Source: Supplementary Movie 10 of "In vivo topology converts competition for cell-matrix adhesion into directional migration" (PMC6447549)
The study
The authors ask how neural crest cells integrate two secreted signals, Sdf1 and Semaphorin 3A (Sema3A), using cultured cells and embryos.

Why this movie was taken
It belongs to tests of light-controlled Rac1 activation in single cultured Xenopus laevis neural crest cells. Cells carry CRY2-Tiam1-mCherry (Tiam1 activates Rac1) and CIBN-CaaX-GFP (membrane docking site). Light below 500 nm makes CRY2 bind CIBN, reversibly; this is designed to bring Tiam1 to the membrane and activate endogenous Rac1 there. Columns, left to right: Tiam1-mCherry, CIBN-CaaX-GFP, merge (mCherry red, GFP green). Top row: one example on fibronectin. Middle and bottom rows: two examples on fibronectin plus coated Sema3A (60 ng/mL in the matching figure). Printed ON/OFF labels give the state of the activating light (488 nm laser in the main text). The GFP panel is black in the OFF frame shown, probably because the same light excites GFP, so black there need not mean loss of the protein. Frame interval, duration and scale are not known.

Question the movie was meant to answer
Does switching the activating light on or off change cell shape and protrusions, and does this differ with and without Sema3A?

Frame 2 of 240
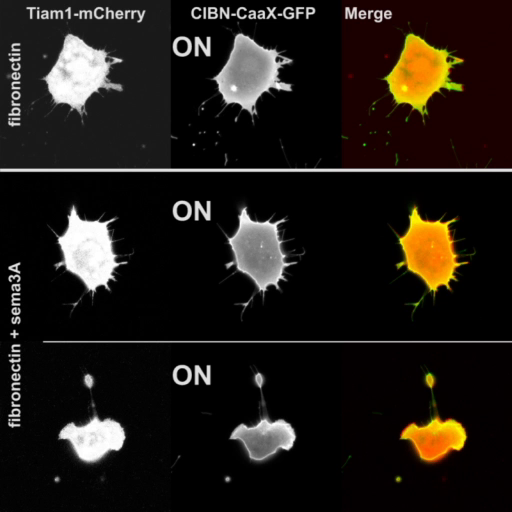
These are single Xenopus cephalic neural crest cells, migratory cells that grip fibronectin through integrins and advance by pushing out actin-rich protrusions. Rac1 normally drives the broad, branched-actin sheets called lamellipodia, while Sema3A, a repulsive cue, is known to restrain spreading and protrusion, probably in part by lowering Rac1 activity. Here light takes over one step: CRY2-Tiam1 should dock on CIBN at the plasma membrane, load Rac1 with GTP there, and release again in the dark. The experiment asks whether that input is enough to extend the cell edge, and whether it can override Sema3A.

The light is already on in all three cells, but their edges are still mostly spiky. The fibronectin cell is polygonal, with thin fibres and a few small blade-like protrusions on one side. The first Sema3A cell has inward-curved edges between its spikes, suggesting a contractile margin held at adhesion points; its fibres could be filopodia or retraction fibres. The second Sema3A cell is compact but already carries broad lobes, plus a thin tether ending in a swelling, probably a trailing remnant. CIBN outlines the membrane as designed, whereas Tiam1 is so bright throughout the cell bodies that recruitment cannot be judged. Earlier light exposure is unknown, so this is a starting point rather than a response.

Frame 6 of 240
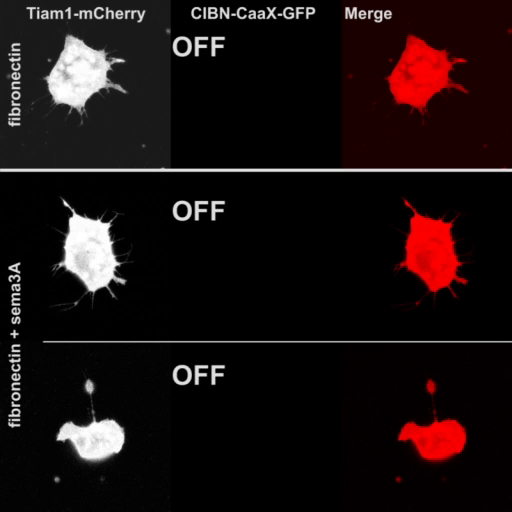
With the activating light off, CRY2-Tiam1 should start releasing CIBN, and Rac1 should return to its GDP-bound state as GAPs act on it. The cells mostly remodel their existing protrusions, with no collapse and no new broad sheet. In the fibronectin cell, the lower blade has narrowed into a longer, tapered process while the body stays polygonal. The first Sema3A cell has drawn in a corner on one flank, its pointed apex has become a long stalk with a widened tip, and a small blade has formed on the opposite flank, so local protrusion continues as the body narrows. The second Sema3A cell keeps its lobes, though one has narrowed, and its tether has shortened slightly, probably under tension.

The narrowing fits falling Rac1 activity, but ordinary edge turnover could produce it too. CRY2–CIBN release takes minutes in other systems, so some Rac1 activity may persist. CIBN cannot be followed without 488 nm excitation, and Tiam1 remains too bright to show release from the membrane.

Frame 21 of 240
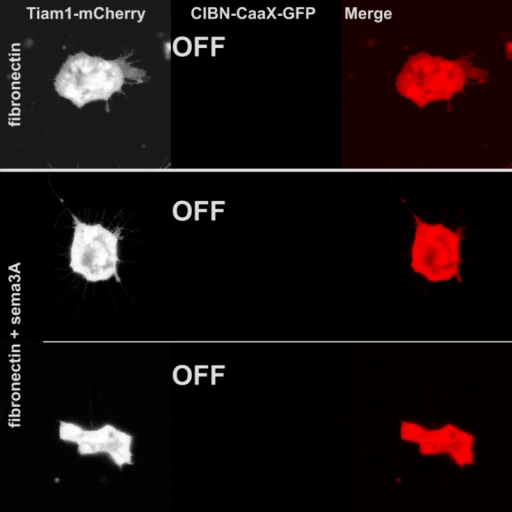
In the dark, the fibronectin cell polarises. Its separate blades on one flank widen and merge into a thin, fan-shaped lamella edged with spikes, while the opposite corner and fibres withdraw and the body elongates and shifts toward the fan. This looks like lamellipodial, branched-actin growth, probably driven by the cell's own Rac1 through integrin signalling, although residual or light-independent activity of the abundant Tiam1 could add to it. It weakens the earlier suggestion that this cell's narrowing blade reflected falling Rac1 activity.

The first Sema3A cell briefly enlarges its flank blade, then loses it as the lower body pulls in. Fine fibres remain over ground the cell once covered, so many are retraction fibres, and its stalk thins to a beaded thread. Contraction is outpacing spreading, as expected for Sema3A.

The second Sema3A cell reels in its tether and absorbs the swelling, supporting a trailing remnant, then stretches into an angular body with broad lobes at both ends. Sema3A therefore does not abolish protrusion here.

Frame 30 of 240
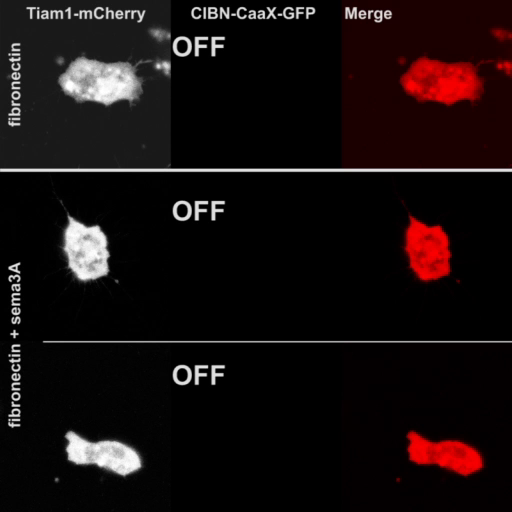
Still in the dark, two of the three cells turn protrusion into net movement. The fibronectin cell moves into its own fan: the thin lamella broadens along its lower side, then the thick cell body fills most of that ground, leaving only a narrow lamella and a few spikes ahead. The rear follows by a smaller amount, so the cell lengthens, probably because new integrin adhesions hold the front while myosin pulls the body forward.

The second Sema3A cell also translocates. Its leading end sharpens, then rounds into a broad lobe while the opposite end withdraws. Coated Sema3A therefore does not prevent this cell from polarising without activating light.

The first Sema3A cell pushes out a blunt corner lobe and then loses it, while its lower process snaps back, leaving a bead on a retraction fibre. The body shifts slightly toward its persistent stalk. Its protrusions form but do not last, perhaps because adhesion is weak or contractility high. This variation without light is the baseline for any later light response.

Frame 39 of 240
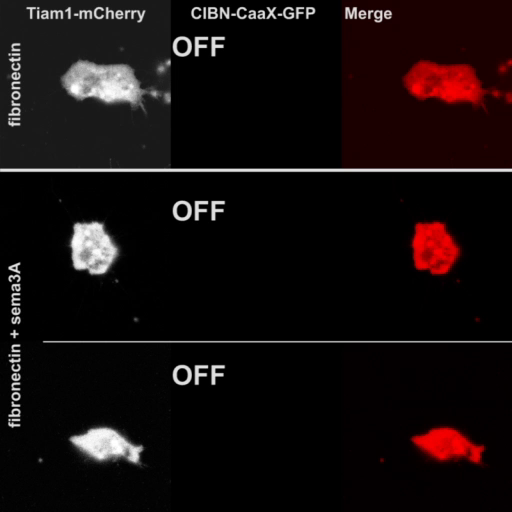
Still in the dark, the cells lose their broad or long protrusions, and two of the three stop moving. The fibronectin cell's narrow front lamella gives way to separate spikes and then a tapered, spiky corner, while the rear hardly moves and the body narrows at its waist. This probably reflects local branched-actin growth fading as bundled filaments and contraction remain.

The first Sema3A cell withdraws its stalk early, leaving a bead behind, so the stalk was not a lasting front. The body shortens and rounds until it covers about 40% less ground than when the light went off, and a flank bump gives way to fine spikes and then a blunt corner: new protrusions keep starting without spreading.

The second Sema3A cell keeps travelling the same way, at least as far as in the previous interval; the field itself shifts here, which hides the advance. Its leading lobe sharpens into a thin, forked process that still moves forward, while the opposite end widens briefly and then is pulled in faster, so the cell shortens as it goes. Rear contraction probably drives this more than new spreading. Falling Rac1 activity could explain the lost lobes, though the earlier growth in the dark makes spontaneous protrusion cycles equally plausible.

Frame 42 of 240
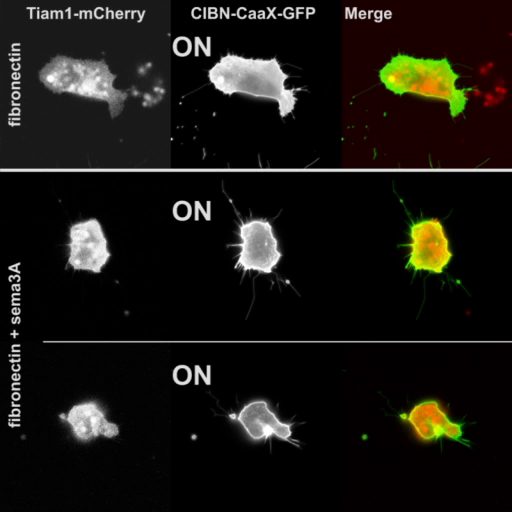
The activating light is back on, and this is the first lit image, so the cells have had a minute or less of input. CRY2-Tiam1 should dock on CIBN within seconds, as a similar CRY2–CIBN system does in other cells (PMC5309899), and load Rac1 with GTP, but the cells diverge. The fibronectin cell widens and turns its tapered, spiky corner into a thin, paddle-shaped lobe fringed with filopodia. This fits Rac1-driven branched-actin growth, though that corner was already active in the dark and a lobe could have started there without light.

The Sema3A cells do not spread. The first stays compact and draws back one flank corner; CIBN shows a membrane thread still linking it to the bead left by its withdrawn stalk, confirming a retraction fibre. The second shortens and rounds, its pointed end shrinking to a small knob and its forked process to a blunt lobe, probably because contraction still dominates. Its apparent displacement is mostly a shift of the field.

Tiam1 looks dimmer in all three cells, but it has been fading steadily since the start, so most of this is probably bleaching and not redistribution. It shows no clear rim yet, so recruitment remains unproven. The early difference fits Sema3A opposing the Rac1 input, but is too brief to establish it.

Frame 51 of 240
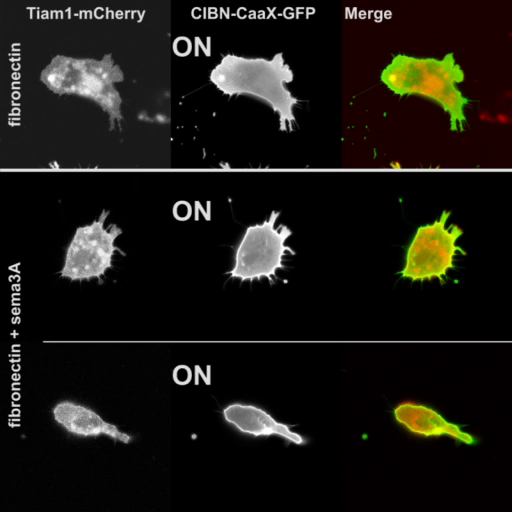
With the activating light on for about three minutes, two cells extend their edges, as expected if membrane Tiam1 is loading Rac1. The fibronectin cell pushes its paddle farther out, where it splits into finger-like processes, and raises a second, rounded lobe at the other corner of the same flank. The edge beside the paddle curves inward while the rear stays put, so the cell now has two competing fronts, probably with tension between adhesions.

The first Sema3A cell now spreads clearly: its CIBN-outlined footprint grows by about a third, short spikes appear around its margin, and one flank then sends out several blade- and finger-like protrusions. This reverses its steady shrinkage in the dark and weakens the earlier suggestion that Sema3A blocks the Rac1 input; the response may simply be slower here.

The second Sema3A cell responds differently. It draws in its knob and most spikes, then stretches into a smooth spindle with one narrow process, so it elongates without covering more ground.

A faint Tiam1 rim now appears along parts of the edge of both Sema3A cells, where none was visible in the dark. This fits recruitment to the membrane, but CIBN's rim sharpens too, so flattening or focus could contribute. Causation stays open, because the fibronectin cell grew similar protrusions in the dark.

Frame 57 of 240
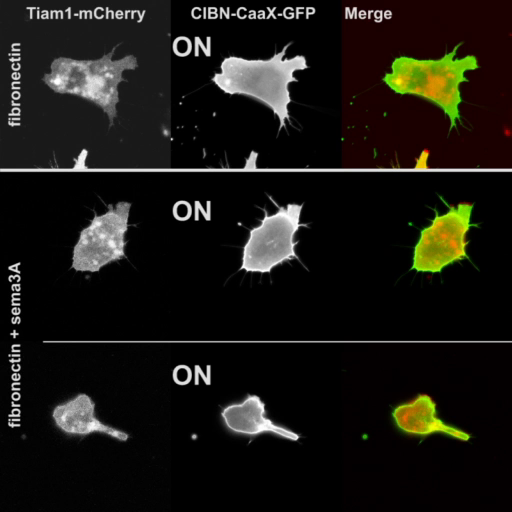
With the light still on, each cell now favours one site of protrusion, although the earlier competing sites have not all disappeared. In the fibronectin cell, the rounded lobe lengthens into a blunt process with spikes beside it, while the former paddle draws back to a taper trailing thin fibres, probably retraction fibres. One front seems to be winning, perhaps through competition for actin regulators or membrane tension.

The first Sema3A cell turns one of its blades into a club and then a broader, flat-ended lobe. Its body moves toward that lobe, leaving retraction fibres behind and pulling in the bead on its old thread. The second, until now a spindle, bulges out a broad lobe beside its narrowing process, so its lack of broad protrusion was temporary.

Sema3A therefore does not prevent polarised protrusion under light, but similar dark behaviour leaves causation open. Tiam1 ahead of CIBN at some tips probably reflects movement between exposures, not recruitment.

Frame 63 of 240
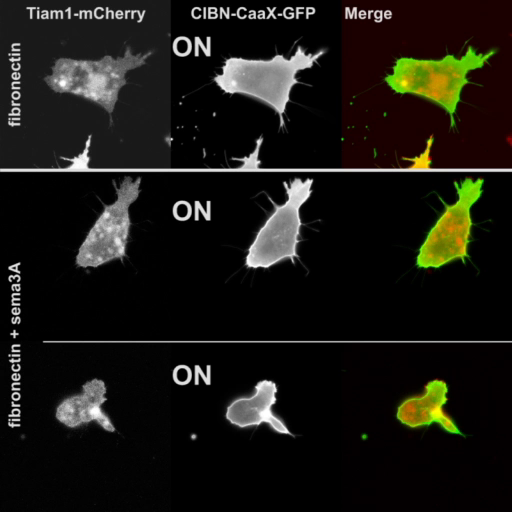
Under continued light, each cell builds up the protrusion it had begun to favour, with and without Sema3A. The fibronectin cell stretches its blunt process into a longer arm that then frays into spikes, while the former paddle shrinks to a thin tail. Its rear holds, so protrusion has not become migration.

The first Sema3A cell extends its lobe into a flared lamella on a neck, whose front then splits into fingers. The body tapers toward it and the rear creeps forward, leaving fibres, probably as adhesions at the front carry myosin-generated tension. The second grows its bulge into a rounded lobe as the older process shortens and tapers. Both markers brighten at its base, probably because cytoplasm and membrane pile up there.

CIBN lights whole cells, so the illumination is not confined to these fronts; internal polarity probably chooses the site, with Rac1 perhaps supporting growth. Tiam1 is not visibly enriched in these thin protrusions.

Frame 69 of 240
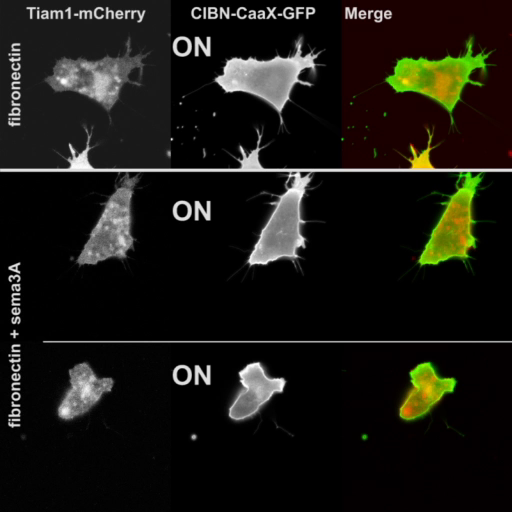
Under continued light, the second Sema3A cell settles the competition between its two processes. It rapidly withdraws the older one, leaving only branched retraction fibres, while its lobe broadens into a hood-like lamella and advances. The bright pile-up of both markers at the process base spreads out, supporting accumulated cytoplasm and membrane rather than local Tiam1 recruitment. The single front is brief: it then splits into two lobes with an inward-curved edge between them, perhaps because protrusion stalls or adhesion weakens there.

The first Sema3A cell pushes its lamella beyond the view, and its thick body follows, filling the former neck. The rear lags, so the cell stretches into a wedge and adds a small flank blade. The fibronectin cell instead breaks its arm into divergent fingers and spikes without moving its body.

Broad, advancing protrusions can therefore form on Sema3A under light, but Rac1 activation across the cell, if it occurs, does not hold them as one stable front.

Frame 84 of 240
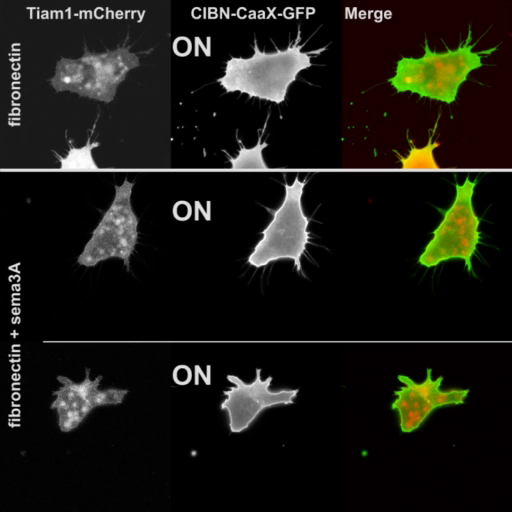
Still under activating light, all three cells shift from broad fronts to many narrow protrusions, though Rac1 is classically a driver of sheets. The second Sema3A cell keeps spreading as it does so, covering about a quarter more ground: it first widens its front lobe, then small tips appear along its edge and the lobe quickly breaks into separate fingers, while its other lobe lengthens into a spiky process. Its body advances little once field drift is discounted, so this is spreading and not migration. The first Sema3A cell loses its advance: its front draws back and narrows to a neck, and spikes fan out from its flank and rear, while its footprint stays well above its size in the dark. Because the rear holds still, many are probably new filopodia rather than retraction fibres.

The fibronectin cell absorbs its tail and fills its inward-curved edge, becoming fuller in outline and spiky nearly all around without gaining area.

Cell-wide Rac1 activation could spread protrusion this way, perhaps with Cdc42 or formins building filopodia, but spontaneous cycling remains possible. Tiam1 looks more punctate in the second Sema3A cell; light-induced CRY2 clustering, vesicles or focus could explain that, and it does not show membrane recruitment.

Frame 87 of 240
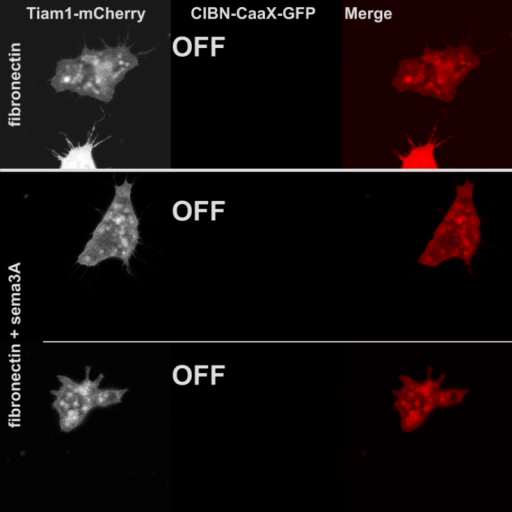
All three cells keep the shapes they built under light as the activating light goes off, so any loss of Rac1 input has not yet caused collapse or broad spreading. CRY2 should be starting to release CIBN, but release and GTP hydrolysis take time, and existing actin and adhesions can hold a cell's shape meanwhile.

Changes are confined to fine protrusions. In the fibronectin cell, Tiam1 shows the spike cluster at one corner shortening, while a neighbouring cell's long process thins and bends, probably losing tension or attachment. The first Sema3A cell keeps its necked wedge, and the second keeps its fingers, with one slightly longer and another narrower. Ordinary filopodial turnover could explain all of this. Many fine spikes seem to vanish only because CIBN is no longer excited.

Tiam1 puncta persist in the dark. That does not exclude light-induced CRY2 clusters, which also take minutes to dissolve in other systems, but vesicles or aggregates remain equally possible.

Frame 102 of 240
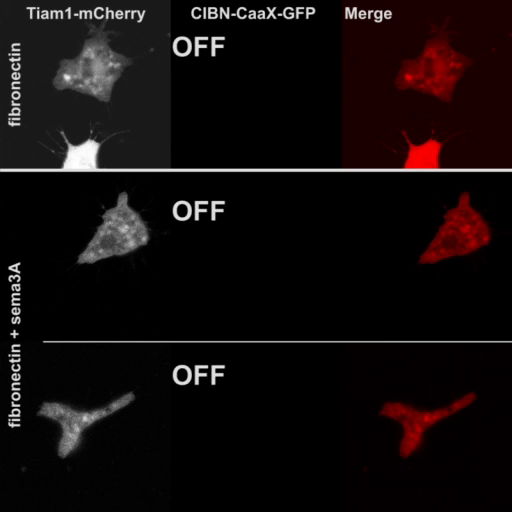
With the light off for about five minutes, the cells replace their many fine protrusions with fewer, larger ones, as if protrusion has become less dispersed, and the ground they cover starts to shrink. The second Sema3A cell changes most: it draws in its upper fingers, then extends three blunt arms as its body thins into a Y, probably with contractile, inward-curved edges held between adhesions at the tips. The first Sema3A cell holds its light-grown footprint for about four minutes, then contracts: a lower corner process withdraws and the neck shrinks to a stub while the flank bulges, making the body more compact. The delay fits CRY2 leaving CIBN over about five minutes, as measured in another system (PMC5309899).

The fibronectin cell loses most of its spikes, then pushes a thin lobe from its upper edge that ends in fingers, while its rear holds. Growth without light again suggests that endogenous Rac1 activity is sufficient, though residual Tiam1 activity remains possible.

Tiam1 puncta look fainter, but the whole Tiam1 signal keeps fading, probably by bleaching, and most puncta still stand out from the surrounding cytoplasm. Their dimming therefore does not show CRY2 clusters dissolving.

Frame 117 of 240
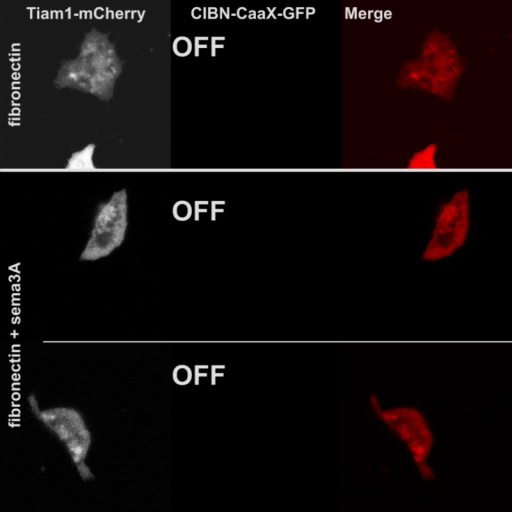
With the light still off, both Sema3A cells contract. The second resolves its three-way competition: its long arm thins unevenly, keeping a swollen tip, then snaps back abruptly, probably because its adhesion failed under tension. Its contents refill the body, which becomes a crescent, smooth and outwardly curved where the arm had been. The two remaining ends then grow narrow processes in opposite directions, so the cell goes from three poles to two without choosing a front.

The first Sema3A cell draws in its flank, loses most spikes and gives up about a further quarter of its footprint. Its neck briefly swells into a knob, then merges into a smooth, half-moon body, so contraction now outweighs protrusion. The fibronectin cell fills the space behind its upper fingers with a broad lobe while a side corner withdraws and the rear holds, so sheet growth again needs no activating light, although the cell covers slightly less ground overall.

Bright Tiam1 patches still stand out in the second Sema3A cell after about ten minutes of darkness. Vesicles or local cell thickness could explain them. Large clusters of some CRY2 mutants can outlast an hour in the dark in other cells (PMC5601944), so clusters are not excluded.

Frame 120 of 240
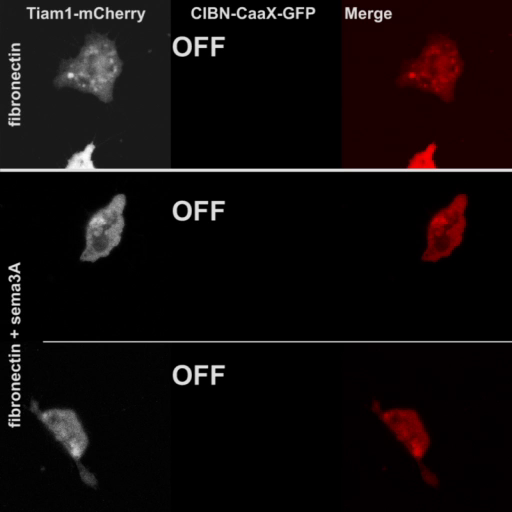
Still without activating light, the Sema3A cells keep two-ended shapes, stay small, and neither establishes a broad front. The first loses its smooth half-moon form: the inward-curved flank bulges out, the opposite edge becomes scalloped, and the ends turn into a rounded, finger-like process and a blunt corner. Cytoplasm is probably being redistributed as cortical tension shifts, with small local protrusions restarting. The cell covers no more ground than before, so this is a change of shape and not renewed spreading. The dark oval that excludes Tiam1, probably the nucleus, looks larger and better defined, perhaps because it lies flatter or nearer the focal plane.

In the second, the upper process thins and shortens while the lower one lengthens slightly, its neck thinning behind a swollen tip. The tip probably remains anchored as the body pulls away, much like the arm that later snapped back, so this is not yet a leading front.

The fibronectin cell mainly holds its area, with spikes along its upper edge. Its Tiam1 puncta look sharper in the dark, though focus may contribute, so they are poor evidence of light-induced CRY2 clustering.

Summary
Neural crest cells move by balancing Rac1-driven actin protrusion and integrin adhesion against myosin contraction. Here, light should dock CRY2-Tiam1 on membrane CIBN and activate Rac1. Times are frame numbers. The title card gives one picture per minute and each picture lasts three frames, so the dark, light and dark periods last about 12, 15 and 12 minutes; frames 121–240 replay the same sequence.

At frame 2 (ON), all cells were spiky or lobed. In the dark (6–39), the fibronectin cell polarised and advanced, then stalled, and the second Sema3A cell moved until 39 while shortening. The first Sema3A cell lost about 40% of its footprint. By 39, all had lost their broad or long fronts.

Under light (42–84), the fibronectin cell extended competing lobes within frames 42–51 and its footprint grew by about a fifth. The first Sema3A cell spread from about 48 and gained more than half; the second grew a broad lobe from 57 and gained about a third. By 84, protrusion had become finger-like and dispersed.

In the second dark period, shapes persisted for about four minutes (87–99). The first Sema3A cell then lost about a third of its footprint and the second about a fifth, both becoming smoother and two-ended (117–120). The fibronectin cell still grew a broad lobe and shrank least. Light therefore probably tilts an already active protrusion–contraction cycle.

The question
The movie answers largely yes for the Sema3A cells. Both shrank or shortened in the dark, spread under light and shrank again, with delays of a few minutes. This suggests that light-driven Rac1 activity can support protrusion despite Sema3A, which lowers active Rac1 in these cells (PMC8714065). The fibronectin cell changed size less and formed broad sheets in the dark (21, 117), so its dependence on light is weaker. In the companion Supplementary Movie 11, Sema3A cells with CIBN alone stayed compact under repeated 488 nm pulses, while cells with CRY2-Tiam1 were larger, so light alone is an unlikely cause.

The contrast is not absolute, because the second Sema3A cell moved in the dark (21–39). Three cells, only a faint Tiam1 rim under light and no Rac1 readout leave the molecular cause and a reliable Sema3A difference open.

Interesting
First, sustained light was accompanied by a change from lobes to many fingers (69–84), while the second Sema3A cell still spread. Excess cell-wide Rac1 may prevent one front from dominating, or Cdc42 and formins may join in. Confidence is low to moderate. Compare local with global illumination, using Rac1 and Cdc42 biosensors and a Tiam1 mutant unable to activate Rac1.

Second, Tiam1 puncta were present before the second light period (39), stood out about twice as strongly by 84, and largely persisted in darkness (120) despite steady bleaching. They could be vesicles, aggregates or long-lived CRY2 clusters, which some CRY2 mutants form (PMC5601944). Their presence is clear, but their identity is not. Test them with endosome markers, FRAP and CRY2 lacking Tiam1.

Third, CIBN-positive dots stayed fixed on the substrate beside the fibronectin cell at 2 and 42–84, with little or no Tiam1 signal. They may be membrane remnants or migrasomes left by earlier retraction, though debris is possible. Confidence is low. Test with tetraspanin and integrin labels, electron microscopy, and imaging of their formation.

